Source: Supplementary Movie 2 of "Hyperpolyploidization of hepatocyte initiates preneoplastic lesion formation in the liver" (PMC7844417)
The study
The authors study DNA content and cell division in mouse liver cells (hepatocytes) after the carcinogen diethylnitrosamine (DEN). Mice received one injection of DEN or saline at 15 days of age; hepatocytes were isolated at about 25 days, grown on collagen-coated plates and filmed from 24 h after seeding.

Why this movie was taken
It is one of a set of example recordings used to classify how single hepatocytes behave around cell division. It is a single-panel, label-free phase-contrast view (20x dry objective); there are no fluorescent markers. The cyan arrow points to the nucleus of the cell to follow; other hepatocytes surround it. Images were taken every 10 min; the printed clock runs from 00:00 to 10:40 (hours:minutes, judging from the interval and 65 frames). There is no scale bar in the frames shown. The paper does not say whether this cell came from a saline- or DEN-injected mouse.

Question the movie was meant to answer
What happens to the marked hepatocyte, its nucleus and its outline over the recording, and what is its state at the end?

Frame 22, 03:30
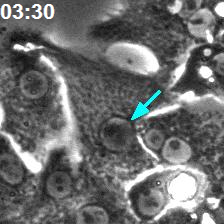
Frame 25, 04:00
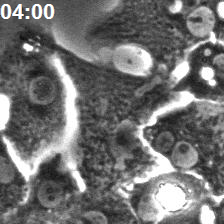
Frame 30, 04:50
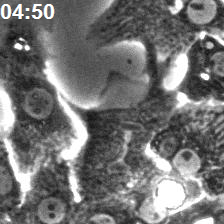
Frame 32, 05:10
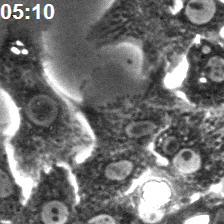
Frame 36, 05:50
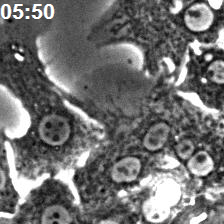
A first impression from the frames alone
The marked cell retracts and respreads one free edge in step with mitosis, without full rounding or a visible furrow. Seen: the edge draws back strongly between 04:00 and 04:30, just as the nuclear outline is lost, and two gaps join. A thin sheet advances again from 04:50, when the chromosome sets are separating, and keeps spreading as two nuclei form. No full rounding or furrow is seen. Established: mitotic cells usually raise cortical tension on entry and respread on exit. Inference: this cell may run the contraction and spreading programme mainly at its free side while adherent borders hold the rest, so the cortical cycle works but no equatorial ring forms. A gap was already opening from about 02:20, so part of the retraction may be unrelated.

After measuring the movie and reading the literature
Flat dividing liver cell shrinks back, then respreads
One liver cell that split its nucleus but not its body pulled in its free edge as mitosis began and spread out again as the chromosomes separated, a flattened form of what other dividing liver cells in the same study do.

Several needed tests cannot be run here: there is no myosin, RhoA or membrane marker, only one example of the 'no ring' class, and no isolated-versus-crowded comparison. One test that could be run came out against the first reader: contacted borders do not hold still.

What is seen, in one cell and one division, is real. Measured against a dark dot fixed to about one pixel and a facing non-mitotic edge that stays still, the free edge retracts 36-40 pixels from 04:00 to 04:50, starting within one frame of nuclear outline loss. A thin sheet is back as the chromosome sets separate and most of the distance is regained by 05:00. The cell stays flat: at most 6% of its body saturates, against peaks of 40-82% in Movies 1, 3 and 5.

The cycle is not special to this cell. All four other free-edge divisions seen, in three of four movies opened, retract near outline loss and respread at exit, whether cleaving fully or failing abscission. All four round strongly, so the flat form without a clear furrow repeats in none. Movie 4 has no free edge.

Against the timing claim: the edge had already crept about 16 pixels, and a non-mitotic neighbour in Movie 3 moved its edge tens of pixels, though gradually. Distance alone does not mark mitosis; abruptness and timing do.

Against contraction being confined to the free side: the left contacted border moves in by about 30 pixels at the midplane and returns, at every threshold tried. It is furthest in at 05:50-06:00, after the free edge has respread. The front is broad, which favours a push by the neighbour, but dents facing the midplane leave a shallow regressing constriction possible. Right-border values depend on threshold, so total width is approximate.

The ordinary mitotic programme explains this best, at about 80%; its mechanism here is inferred from other cells. The nearest paper opened shows polar actomyosin loss and respreading without a ring in RACGAP1-depleted cells that become binucleate. What remains new is a single unperturbed, flat primary hepatocyte. The source paper reports the binucleate outcome and class ratios; the text passages, Figs 1 and 5 and Supplementary Figs 1f-k and 5 do not describe or plot the edge cycle. A reviewer also found cell boundaries very hard to see.

I rate it a new case of a known kind, of modest interest. Many 'no ring' hepatocytes with a membrane and myosin marker would settle the rest.

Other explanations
(1) Non-mitotic edge fluctuation or widening of the earlier gap: ~10%. For: gap from ~02:20, pre-mitotic creep, slow interphase excursions in Movie 3. Against: onset within a frame of outline loss, reversal at separation, 5 of 5 divisions.
(2) Pull or release by neighbours: ~7%. For: left neighbour and right wedge also move. Against: left-border shift peaks at frames 36-37, after the free edge has respread (30-31).
(3) The returning sheet belongs to another cell: ~3%. Against: cytoplasm of the marked cell fills it by 39-45.
(4) Separate question, not exclusive of the above: midplane narrowing is a shallow regressing furrow rather than neighbour push: ~20%. For: dents facing the midplane, recovery. Against: broad front; no bridge or bright cleft between the nuclei.
Not used either way: the upper neighbour's abrupt edge withdrawal in frames 51-56; it brightens soon after and may be mitotic but lies mostly out of frame.

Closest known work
Nearest: PMC8490981 (opened). Cells without an actomyosin ring (RACGAP1 depleted) still lose polar actomyosin, change shape, respread and become binucleate. Same: exit respreading without furrowing. Differs: depleted cells with labelled cortex. Left as new: only one unperturbed primary hepatocyte, staying flat, no marker.
PMC10104879 (opened): mitosis weakens matrix and strengthens cell-cell adhesion; HeLa force measurements.
PMC7614879 (opened): respreading within 10 min of anaphase onset, refilling the mother footprint; MCF10A.
PMC11090133 (opened): human hepatocyte binucleation by late furrow regression.
PMC5740157 (opened): earlier mouse hepatocyte time-lapse cited for the class definitions; abscission failure.
PMC5125678 (opened): TGFbeta-induced furrow regression.
PMC3485502 (opened): review; returned passages do not address edges.
PMC4910015 (abstract only): edge retraction in mitotic rounding correlates with spindle axis.

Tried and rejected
Drift: rejected, dot fixed to ~1 px. Focus: only frame 35 is defocused, after retraction and first respreading. Repeated frames: none. Contacts holding: contradicted on the left border at four thresholds. Right-side widths: unreliable, so the earlier single-threshold total (93 to 58.5 px) is replaced by a range. Flatness as the cause of furrow failure: not supported, since crowded Movie 4 has furrows marked by the authors without strong rounding in the frames sampled.

